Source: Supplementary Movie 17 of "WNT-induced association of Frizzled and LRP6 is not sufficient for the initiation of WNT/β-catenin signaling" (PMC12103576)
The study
The authors use BRET, signalling assays and single-molecule imaging to study how the WNT receptor Frizzled 5 (FZD5) and the co-receptor LRP6 behave at the plasma membrane when WNT ligands are added.

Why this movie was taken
It belongs to a set using LRP6-5A, a mutant lacking the C-terminal phosphorylation sites, filmed untreated and early and late after WNT-3A. Living CHO-K1 hamster cells, transfected to give low receptor density, were imaged by two-colour TIRF microscopy at 37 °C. Magenta: SNAP-FZD5 labelled with SiR-647. Green: Halo-LRP6-5A labelled with R110. White: the two colours overlap. Treatment is 100 nM WNT-3A; the description says "early" but gives 10-30 min, so this is probably the late time point. Single merged panel, raw images without tracks. Images were acquired every 33 ms, 400 per sequence; this file has 100 frames, said to play in real time, and how they were selected is not stated. No clock. Scale bar 10 µm.

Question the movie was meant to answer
How are FZD5 and the mutant LRP6 distributed and moving on the cell surface, alone and relative to each other, after WNT-3A?

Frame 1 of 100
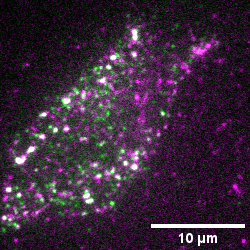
The basal membrane of one CHO-K1 cell lies within the thin TIRF layer, so FZD5 and LRP6-5A are seen at or just beneath the surface touching the glass. From other work, WNT-3A binds both the seven-pass receptor FZD5 and the single-pass co-receptor LRP6. FZD5 recruits Dishevelled, kinases phosphorylate the LRP6 tail, and Axin docks there, stabilising β-catenin; the assembly can cluster into signalosomes and be internalised. The 5A tail lacks the phosphorylation sites, so the experiment asks whether the receptors still meet, cluster and slow down when that step is blocked.

WNT-3A has already been present for minutes, and the receptors are in mixed states. Many faint spots carry only FZD5 or only LRP6-5A, probably single molecules or small groups. Much brighter spots carry both, strung along one long edge and scattered elsewhere, so the mutant tail does not prevent the two from accumulating together. These probably hold many molecules, in clusters, coated pits or shallow endosomes; overlap at this resolution does not prove binding. FZD5 also gathers with little LRP6-5A at one narrow tip, so not every FZD5 accumulation includes the co-receptor. Sparse FZD5-channel spots outside the cell are probably dye stuck to the glass. Mobility, and any WNT-3A effect, cannot be judged from one frame.

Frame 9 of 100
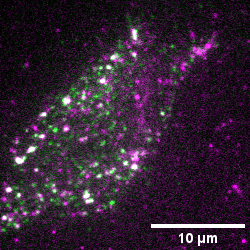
The receptors sort into two mobility classes. The bright accumulations holding both FZD5 and LRP6-5A, along the long edge and in the pair near the lower margin, stay in place to within roughly 0.1 µm, about a quarter of a second if frames are consecutive at 33 ms. Between them, the faint single-receptor spots rearrange from frame to frame, as expected for receptors diffusing in the membrane, although photon noise and blinking at this low signal add to the turnover.

Something probably holds the shared sites, such as a coated pit, the cortical actin or crowding within a large cluster. LRP6-5A stays at them although its tail cannot be phosphorylated at the mutated sites. One shared spot just inside the long edge loses most of its FZD5 signal within a frame or two around frame 8, leaving LRP6-5A alone; a few FZD5 molecules may have left together, or a dye went dark. The FZD5-rich tip also persists. WNT-3A is a plausible cause of the accumulations: the untreated mutant cell in the same set has few bright shared sites (18, against 65 here by the same count) and almost no match between the two receptor patterns. That is one cell per condition, so it supports the link without proving it.

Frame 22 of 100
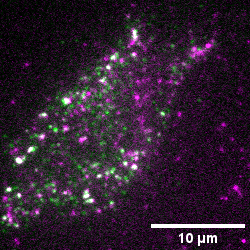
Confinement here does not require the partner receptor, which refines my earlier split into fixed shared sites and mobile single receptors. Two LRP6-5A spots just inside the long edge, with little FZD5, keep their positions throughout, about 0.4 s if frames are consecutive. So do an FZD5-only spot in mid-cell and an FZD5-dominated pair nearer the long edge. Probably each receptor can be trapped separately, in a coated pit, by the cortical actin or in a vesicle beneath the membrane, so shared immobility need not mean a WNT-bridged complex.

The largest shared accumulations also hold their places, though they are at the display's ceiling, so their position can be judged better than their amount. The faint receptors between them keep reshuffling. FZD5 at the fixed sites already moves both ways. It dims at a shared site near the upper long edge around frames 12–15 and is back by about frame 19; it brightens in the FZD5-dominated pair; and it fades at a spot just behind the FZD5-rich tip. Receptors may be entering and leaving, but a return in the same place within about 0.2 s is equally what a blinking SiR dye would give. No shared cluster visibly forms or merges.

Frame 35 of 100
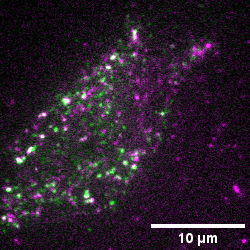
The fixed sites keep their positions while their receptor make-up drifts, mostly toward less signal. FZD5 falls at a site near the lower-left margin and in the FZD5-dominated pair nearer the long edge, and the upper member of the bright lower pair only begins to lose FZD5 in the last frames, around 34–35. LRP6-5A remains confined as the FZD5 signal falls, consistent with each receptor being held partly on its own. Much of this is not site-specific: across the whole cell FZD5 signal is down by roughly 30% and LRP6-5A by roughly 25% since the start, and FZD5-channel spots on the glass also become fewer. Bleaching therefore explains much of the drift, and unseen FZD5 may still be there.

The colour balance can also shift the other way. In the group at the lower bend, one site looks strongly FZD5-rich by about frame 29, mainly because LRP6-5A there drops in a step at frames 26–28 while FZD5 rises only slightly. A single LRP6-5A may have left or bleached beside FZD5 that stayed. The largest shared accumulations and FZD5-rich tip have now persisted for about 1.1 s if frames are consecutive, longer than a flicker but too short to follow endocytosis.

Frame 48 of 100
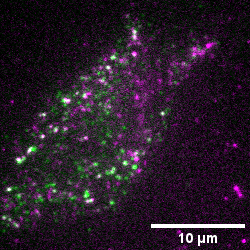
FZD5 content at fixed sites rises as well as falls. The spot just inside the long edge that had been left with LRP6-5A alone regains FZD5 from about frame 40, after roughly a second without it, and a neighbouring LRP6-5A site about 0.6 µm away gains FZD5 from about frame 46. Neither site moves. Diffusing FZD5 may have been captured there, or dark SiR dyes may have recovered; bleaching alone cannot brighten a site. FZD5-channel spots on bare glass also appear and vanish, one of them switching off completely by about frame 40, so dye behaviour remains a serious alternative.

The main loss is in the lower bright pair, whose upper member drops from strong FZD5 to less than half between frames 35 and 40, while its LRP6-5A stays in place. Just below the upper projection, a site comes to look FZD5-rich because its LRP6-5A has roughly halved since the start; its FZD5 dips only briefly around frame 35 and is otherwise steady. The main shared accumulations along the long edge keep their positions, about 1.6 s into the sequence if frames are consecutive. That favours a lasting scaffold or trap whose occupants may turn over, with mutant LRP6 still retained. No cluster visibly travels or merges.

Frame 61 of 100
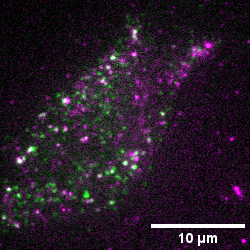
Individual shared sites lose FZD5 at different times while their neighbours persist, so these traps are probably independent. A bright shared site inside the long edge loses about two thirds of its FZD5 signal within two or three frames at about frame 60, leaving weaker LRP6-5A in the same place. Farther up that edge, another site fades in both channels from about frame 57. FZD5 may have diffused out of a trap or bleached; bleaching in one channel alone would not explain the second site, where the cluster could have lost members of both kinds or moved out of the TIRF layer. In the lower bright pair, the upper member's FZD5 reaches background by about frame 52, with its LRP6-5A unmoved.

Elsewhere, a new FZD5-rich spot appears along the neck behind the FZD5-rich tip. In the lower bend, an LRP6-5A-dominated site regains FZD5 around frames 50–56 but loses it again by 61, a return of only about 0.3 s. The largest shared accumulations stay put, about 2 s into the sequence if frames are consecutive. One off-cell FZD5-channel spot shifts gradually by roughly 0.7 µm, so not all the spots outside the cell are stuck to the glass.

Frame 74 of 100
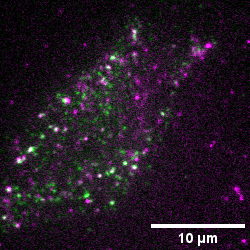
Both receptors leave and return together at one site, which no single dye can explain. At the lower-left end, a shared accumulation loses about half its FZD5 and half its LRP6-5A signal between frames 63 and 68, then both recover at the same place by about frame 74, with FZD5 now dominant. A structure carrying both receptors, such as a pit or vesicle, probably moved briefly deeper in the TIRF layer, or a cluster dispersed and re-formed; the movie cannot separate these.

Elsewhere the receptors change separately. The FZD5-rich site below the upper projection loses over a third of its FZD5 after about frame 65 while its LRP6-5A holds, and now looks more evenly mixed. FZD5 spots nearest the tip go dark, but the one farther down the neck remains. Near the lower margin, FZD5 recovers beside the LRP6-5A accumulation by about frame 70, without the two merging. Beside the shared site at the margin opposite the long edge, an LRP6-5A spot about 0.7 µm away is brightest around frames 67–69 and weaker before and after, so it is probably a fixed site with varying occupancy rather than a passing receptor. The FZD5-only mid-cell spot has stayed put throughout, again showing confinement without visible LRP6-5A.

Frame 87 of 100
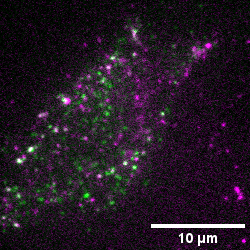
FZD5 keeps changing at the fixed sites while the large LRP6-5A accumulations stay put. The lower-left site that had just recovered fades again: FZD5 falls by more than half between frames 79 and 81, and its LRP6-5A has slipped back too, leaving a weak residue of both. Near the lower margin, the FZD5 spot beside the LRP6-5A accumulation disappears between frames 77 and 78, and an FZD5 spot appears about 0.5 µm farther along in that same frame. This could be one FZD5 hopping between confinement zones. But the second position had held both receptors a second earlier, and its weak remaining LRP6-5A drops over the same few frames, so one dye going dark as another lights up is equally possible.

The glass supplies a warning: an off-cell FZD5-channel spot that went dark around frame 40 lights up again in the same place at about frame 80. So FZD5-channel signal can return without any trap in a cell membrane. LRP6-5A is not always retained either: a site just inside the long edge loses about half its LRP6-5A signal by about frame 78, through exit, bleaching or leaving the TIRF layer. The largest shared accumulations, FZD5-rich tip and FZD5-only mid-cell spot hold position, now about 2.9 s into the sequence if frames are consecutive.

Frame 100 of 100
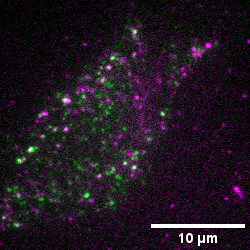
FZD5 can be seen moving up to an LRP6-5A site and away again. Near the lower margin, a mobile FZD5 spot drifts about 1 µm toward the large LRP6-5A accumulation, and FZD5 brightens at its edge around frames 94–98, most at 95. By frames 99–100 the FZD5 spot lies about 0.5 µm off, while the LRP6-5A has not moved. More than one FZD5 may be involved, but the encounter lasts only about 0.15 s, so a large pool of mutant LRP6 does not necessarily hold an arriving FZD5.

Elsewhere FZD5 brightens in place. It rises at a site inside the long edge by frame 89, and by frame 96 at one end of an elongated site on that edge, about 0.5 µm from the LRP6-5A, so that overlap was partly two neighbouring pools. In the lower bend, FZD5 is again up at an LRP6-5A-dominated site from about frame 93, but it has been rising and falling there every few tenths of a second, so blinking is as likely as refilling. The largest shared accumulations, the FZD5-rich tip and the FZD5-only mid-cell spot persist to the end, about 3.3 s if frames are consecutive. The mutant tail therefore permits confinement and co-accumulation with FZD5, while stable one-to-one pairing is not shown.

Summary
WNT-3A can bring FZD5 and LRP6 together. Phosphorylation of the LRP6 tail then normally helps recruit Axin and drive β-catenin signalling. Here that tail lacks the C-terminal sites, yet both receptors still gather at confined places on the basal membrane. Shared accumulations, already present in frame 1, line the long edge and lower margin. The largest hold position to within 0.1 µm throughout, about 3.3 s if frames are consecutive, while fainter receptors rearrange between them.

Signal at these sites varies more than position. Across the cell FZD5 falls by about half and LRP6-5A by nearly as much, mostly bleaching. On top of that, FZD5 switches abruptly at single sites: lost inside the long edge at frame 8 (0.3 s) and regained from about frame 40 (1.3 s); lost from the upper member of the lower pair over frames 35–52; lost from another long-edge site at frame 60. One lower-left site dims and recovers in both channels over frames 63–74. Receptors may exchange through lasting traps, but an off-cell FZD5-channel spot also goes dark at frame 40 and returns at 80, so SiR blinking can mimic this. The brightest sites are at the display's ceiling, which hides changes in their amount. No cluster visibly forms, merges or is carried away.

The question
Partly. FZD5 and LRP6-5A are distributed unevenly, in shared accumulations, in confined sites dominated by either receptor, and as faint, probably diffusing, spots. Frames 1, 22, 48, 74 and 100 show the long-edge sites fixed in place, so the mutant tail permits confinement and overlap with FZD5. Lasting one-to-one pairing is not shown: FZD5 changes while LRP6-5A stays (frames 35–52), and in frames 94–100 an FZD5 spot reaches an LRP6-5A accumulation and leaves again.

The companion movies support a WNT-3A effect. The correlation between the two receptor patterns is 0.03 in the untreated mutant cell, 0.35 early and 0.64 here; for wild-type LRP6 it is 0.07 untreated and 0.79 late. The LRP6-5A pattern also persists more from start to end (correlation 0.76, against 0.23 untreated). So accumulation and confinement do not need the mutated sites. With one cell per condition and unknown display scaling, whether the mutant is weaker than wild type cannot be said. Diffusion rates need the track data.

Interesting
First, FZD5 concentrates at one narrow tip (frames 1–100). The end spot has almost no LRP6-5A, and the patch behind it has about twice as much FZD5 signal as LRP6-5A, against roughly equal signals in the cell body. This could be a protrusion that retains FZD5 separately, or folded membrane; the end spot could even be an adherent particle like those on the glass. A membrane dye and actin marker, in several cells, would test it.

Second, a diffuse FZD5 band crosses mid-cell with about three times as much FZD5 signal as LRP6-5A and contains a stationary FZD5 spot. It may be FZD5 in ER or vesicles just above the membrane. Confidence is moderate that the band is real, low about its location. Cell-impermeant SNAP dye or deeper TIRF penetration would distinguish the pools.

Third, large abrupt changes at fixed spots are almost all in FZD5 (about 38, a third of them gains) and rarely in LRP6-5A (3, all losses). Either FZD5 exchanges through traps that hold LRP6-5A firmly, or SiR simply blinks more than R110. In other work, WNT targets wild-type LRP6 to large clathrin-coated structures through AP2, which could be long-lived plaques (PMC12095580); such structures could hold the mutant here, but nothing in this movie marks clathrin. Swapping dyes, imaging clathrin and actin, and fixed-cell blinking controls would test this.

